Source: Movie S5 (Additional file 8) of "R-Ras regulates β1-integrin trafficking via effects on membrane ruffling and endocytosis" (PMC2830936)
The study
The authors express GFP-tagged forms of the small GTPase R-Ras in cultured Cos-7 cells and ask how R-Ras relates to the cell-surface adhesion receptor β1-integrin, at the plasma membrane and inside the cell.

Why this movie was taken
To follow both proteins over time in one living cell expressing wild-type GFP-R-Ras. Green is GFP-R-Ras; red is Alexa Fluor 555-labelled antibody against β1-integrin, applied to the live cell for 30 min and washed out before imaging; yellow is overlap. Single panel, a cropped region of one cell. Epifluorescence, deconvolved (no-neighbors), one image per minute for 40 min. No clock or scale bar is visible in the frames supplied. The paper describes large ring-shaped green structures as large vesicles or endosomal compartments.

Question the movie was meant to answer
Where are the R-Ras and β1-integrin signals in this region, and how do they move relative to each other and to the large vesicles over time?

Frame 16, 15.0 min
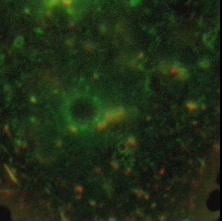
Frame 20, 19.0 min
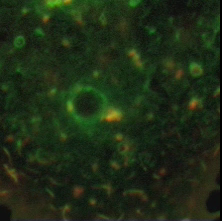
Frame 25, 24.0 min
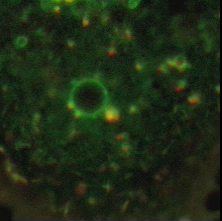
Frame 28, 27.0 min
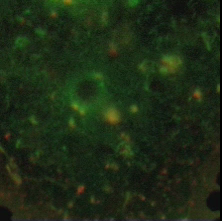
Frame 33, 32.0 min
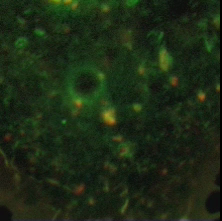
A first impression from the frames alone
The flank endosome mostly holds its place in the cell while the vesicle membrane slides past it, contrary to my note that it travels with the vesicle. Frames: after moving round from the underside, the double-labelled punctum stays at nearly the same place in the cell from 18 to 22 min. At 23 min the signal lies slightly inward, and from 24 to 27 min it is back near its earlier position. Meanwhile the vesicle moves inward, so the punctum ends lower on the rim. Between 26 and 33 min the contact on the other, inward flank also slips rearward. Relative to the vesicle the two flanks slip in opposite rotational senses, which does not fit rigid rotation in the image plane. Inference: the vesicle may slide through a set of cytoskeleton-anchored endosomes, or its surface tethers may flow rearward. From about 28 min the flank puncta do seem to move inward, so anchoring may give way to dragging.

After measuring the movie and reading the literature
Large vesicle slips past two near-stationary endosomes
As one large vesicle drifts toward the cell centre, two small integrin-carrying spots touching its left and right sides move much more slowly than it does, so they slip backward along its rim, while a third, at the front, rides with it.

What cannot be tested comes first: nothing here labels the cytoskeleton, shows depth, or marks vesicle membrane, so anchoring and membrane flow remain guesses. It is one vesicle in one cell, sampled each minute.

What is seen is slip at two of four rim contacts. I fitted the R-Ras ring in every frame and tracked the spots. Between 18 and 26 min the vesicle moved 11.6 px inward, about 1.9 um. The left flank spot moved about a quarter as fast and ended lower on the rim: without frame 24 it scatters 0.97 px about a fixed cell position and 3.48 px about a fixed vesicle position; with frame 24, 2.08 and 3.54. Background moved 0.6 px or less. 'Holds its place' should read 'moves much more slowly'.

The excursion at 23 min is real, but colour, outline and focus change in the next frame, so one endosome jumping back and an exchange of two look alike. The full view has no extra time points.

The right flank is the better evidence. A spot sat near its place from 15 min, some 20 px clear of the rim, and the vesicle came to it. It then slipped 5.7 degrees per minute, against 3.4 the other way on the left. In-plane rotation does not give both.

Against a general rule, a bump on the front of the rim rides with the vesicle (-1.79 against -1.46 px/min), which also proves that the method can find a rider. The underside spot is ambiguous because its two colours disagree. After frame 27 the left and underside spots partly follow and may merge, across a focus loss.

The simplest reading is a moving vesicle passing slower endosomes, with loose contact and some pushing or dragging. Free spots show little net inward movement: 3 of 21 and 3 of 16 reach half the vesicle's speed. Their tracks are noisy, so they are not shown to be strictly parked. No special tether is required.

Fig. 6D contains these frames without comment on the side spots; Fig. 5 is a still of another region. The paper says the bright cluster buds off. From frame 19 to 40 it stands still while the vesicle leaves, so the widening gap alone does not show a bud travelling away.

Held endosomes and temporary contacts are known. Only the opposite-sense slip was not found in print. Real, modest, and probably ordinary mechanics.

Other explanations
1. Tethers or membrane patches flowing rearward over the vesicle surface. For: the left spot overlaps the rim in f19-24 and later stays near it. Against: the right spot was off the vesicle beforehand; free spots are also slow; a front bump does not flow back. About 12%.
2. Rigid in-plane rotation. Against: -3.4 deg/min left, +5.7 deg/min right, in overlapping but not identical time windows (f19-27, f25-33). About 3%. Rolling about an axis in the image plane is untested.
3. Exchange between endosomes at f24-25 on the left flank. For: colour, outline and focus change. Against: f19-23 alone gives -0.43 against -1.13 px/min (fixed-cell RMS 0.84, vesicle 1.49), and f25-27 returns to within 1-2 px. About 35% for that step; the right flank is unaffected.
4. Drift or focus artefact. Background <=0.6 px over f19-27 against 11.6 px for the ring; focus losses are at f8, f15, f28. Excluded for f19-27, not for details of f28-30.
5. Spots above or below the vesicle, no contact. Not excluded in widefield; about 12%. Partial following after f27 argues against it for one spot, if identity holds.

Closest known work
PMC2830936 (source, opened): same vesicle and contacts; delivery, patches and budding, not slip.
Nearest: PMC2533098 (opened): myosin-Vb as a dynamic actin tether retarding inward movement of peripheral endosomes in HeLa cells. Same idea of held endosomes; no large vesicle sliding past them in the passages read.
PMC9359993 (opened): kiss-and-run of Rab5 and Rab11 vesicles with sorting endosomes; temporary contact and cargo exchange, not slip.
PMC4731515 (opened): 'dancing' late endosomes in root hairs, transient contact without fusion, moving together; differs in organism and co-movement.
Abstracts only: PMC5891429, PMC5469940 (myosin VI and endosome position), PMC11304332 (endosome rotation).
Left as new: only the geometry, opposite-sense slip of two contacts on one vesicle; not found in 8 searches.

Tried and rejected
Stage drift and in-plane rotation rejected. Full view has no intermediate time points to resolve 23-24 min. Underside spot not counted as a third case because its colours disagree and it may join the left spot after f27. 'All neighbouring spots are parked' was narrowed after counting. General sliding at the rim rejected: the front bump rides. Other rings move too little in the area enlarged.

